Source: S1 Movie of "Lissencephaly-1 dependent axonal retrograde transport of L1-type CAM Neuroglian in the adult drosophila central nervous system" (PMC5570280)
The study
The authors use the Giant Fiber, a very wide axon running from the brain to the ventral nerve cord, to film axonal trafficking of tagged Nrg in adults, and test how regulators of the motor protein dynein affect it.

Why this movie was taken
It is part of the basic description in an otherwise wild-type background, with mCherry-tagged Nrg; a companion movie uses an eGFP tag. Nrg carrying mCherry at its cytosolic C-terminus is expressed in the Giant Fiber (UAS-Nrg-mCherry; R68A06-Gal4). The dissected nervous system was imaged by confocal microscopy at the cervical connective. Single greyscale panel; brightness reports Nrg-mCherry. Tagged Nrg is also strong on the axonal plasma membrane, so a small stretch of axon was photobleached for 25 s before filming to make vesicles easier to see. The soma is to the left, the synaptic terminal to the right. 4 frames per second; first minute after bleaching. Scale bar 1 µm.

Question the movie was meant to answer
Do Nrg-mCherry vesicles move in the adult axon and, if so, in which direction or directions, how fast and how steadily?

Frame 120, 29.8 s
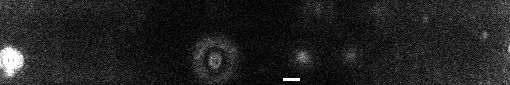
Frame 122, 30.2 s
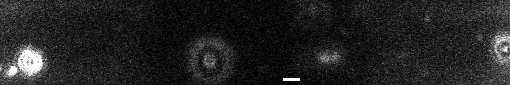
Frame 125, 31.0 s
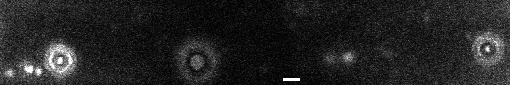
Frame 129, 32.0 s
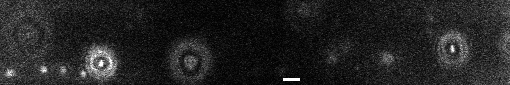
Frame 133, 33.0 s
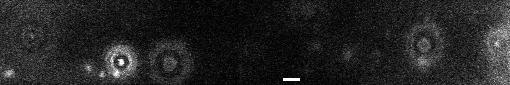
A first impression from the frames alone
One Nrg vesicle makes a 30 s round trip with little net transport. Notes 17-20 describe these legs separately. On the contact sheets they form one nearly continuous path: in at the soma-side edge at 29.8 s, out to about 16 µm along the field by 39 s, back to about 10 µm by 46 s, out to about 15 µm near 50 s, then back to about 4 µm by 60 s. The 'another bright soma-bound vesicle' of note 20 is then probably this same vesicle. It travels roughly 38 µm or more for a net gain of only about 4 µm. Runs of 5-16 µm between turns are much longer than a local tug-of-war jitter. They suggest slow switching between motor states, as for recycling or not-yet-sorted cargo, rather than failed delivery. Motor identity is inferred.

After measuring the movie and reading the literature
One cargo vesicle shuttles back and forth
In a living adult fly axon, one vesicle carrying the adhesion protein Neuroglian moved outward, back, outward and back again within 30 seconds, covering about 40 micrometres but ending less than 4 micrometres from where it came in, and a dimmer neighbour shuttled similarly over shorter stretches.

What cannot be tested comes first. No motor or compartment is labelled, there is no unbleached or untagged control, and this is one axon. So the cause of the turns is unknown. The movement itself is seen.

A bright Neuroglian vesicle enters at the soma side at about 29.5 s and pauses about 2 s. It goes out to 16.9 µm, back to 9.6, out to 15.5 and back to 3.65 µm at the last frame. That is 1 vesicle, three turns, about 40 µm of path. Tracking backward from the end with four settings reached the same vesicle and gave 38.5-38.9 µm, agreeing within 8 px in 106-110 of 121 frames; the disagreements are mostly where rings overlap at the start. A static spot does not drift.

The reader's own test was an identity swap. At the f178 pass, the ringed target and the smaller spot are separate before and after, and the target's core brightness is kept. At f131-142 two ring sizes survive the overlap. Two passes of a dim vesicle are also resolved. Against this, total brightness halves over the path, so the shape at each pass carries the argument.

It is not unique. That dim vesicle itself goes in 5, out 5, in 4.6 and out about 2 µm. Two more go out 4 and 6 µm and return. By hand, about 3 of some 15 outward vesicles entering at the soma edge turned back. In the GFP movie one dim vesicle made one long turn. The slow movies, including the Lis1 knockdown, are too coarsely sampled to show absence.

Do encounters cause turns? A neighbour was close before the f154 turn in 5 of 5 frames, but in 1 of 5 before each of the other two; 64% of random windows have one too. Three turns cannot settle it.

Full-speed runs both ways suggest motors of both polarities on one cargo. That is inference. 'Recycling or unsorted cargo' is not supported, and long runs do not rule out plain motor competition.

The paper calls nearly all outward vesicles steady and scores maximum net displacement, which would hide such trips. Its Fig 1b nevertheless plots an outward vesicle turning back, unremarked. Bidirectional vesicle motion is long established; dense core vesicles in fly axons are said to turn only at the ends.

What remains new is a measured multi-turn track in this axon: a real but ordinary kind of event.

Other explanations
1) Identity swap: against, partners resolved at f178, f172-175, f195-197 and ring sizes conserved at f131-142; backward tracking returns to the same vesicle. For: brightness halves over the path. About 4%.
2) Stage or axon movement: static spot SD 0.06 µm; neighbours move oppositely. Under 1%.
3) Microtubules of mixed polarity with one motor type: lateral position and focus drift, but lateral shift over the last two turns is only a few px. Not tested directly. About 8%.
4) Turns triggered by encounters: I tested this. A neighbour peak lay within 24 px in 5 of 5 frames before the f154 turn, but 1 of 5 before each of f182 and f201; 64% of random 1 s windows also contain one. So no excess is shown with three turns, and one turn fits the rival. The outward vesicle's pass at f178 came 1 s before the f182 turn. The pause at f131-138 meets an inward ringed vesicle. Not excluded; about 10%.
5) Regulated switching tied to an endosome type: untested, a sub-case of the best explanation.
6) Dissection, bleaching or overexpression effect: no unbleached or untagged control; cannot be excluded.

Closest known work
Nearest: PMC5570280, the source (passages and figures opened): same cargo and axon; Fig 1b plots a one-turn reversal, unremarked. New here: only the measured multi-turn track and the second shorter one.
PMC6640005 (passages opened): same lab and axon; repeats the same vesicle classes; keyword search for reversals returned nothing relevant; its videos were not viewed.
PMC10662051 (passages opened): reversals are common for vesicles and arise in vitro without regulators; different cargo, shorter single-motor runs.
PMC12772503 (passages opened): dense core vesicles reported to reverse only at distal termini and proximal axon; differs because these turns are mid-axon.
PMC6385319 (abstract only): bidirectional long-range motility of Rab5 endosomes.

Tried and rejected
My first draft said three turns occurred in this vesicle only; checking the dim vesicle frame by frame disproved that. It also said turns were free of encounters; the f154 turn is not. Automatic linking gave reversals above 2 µm each side in 9 of 57 moving tracks in S1 and 5 of 46 in S2; not used as rates, because some are link errors (S1 f87-156; S2 f147-187, where a brighter vesicle enters as a dim one leaves). By hand, about 3 of roughly 15 outward vesicles entering at the soma edge after f1 went back to or towards that edge, an approximate count. Tethered co-reversal with the small spot beside the target is not established: the spot changes sides and separates. A rebound at f131-142 is ruled out by ring sizes.

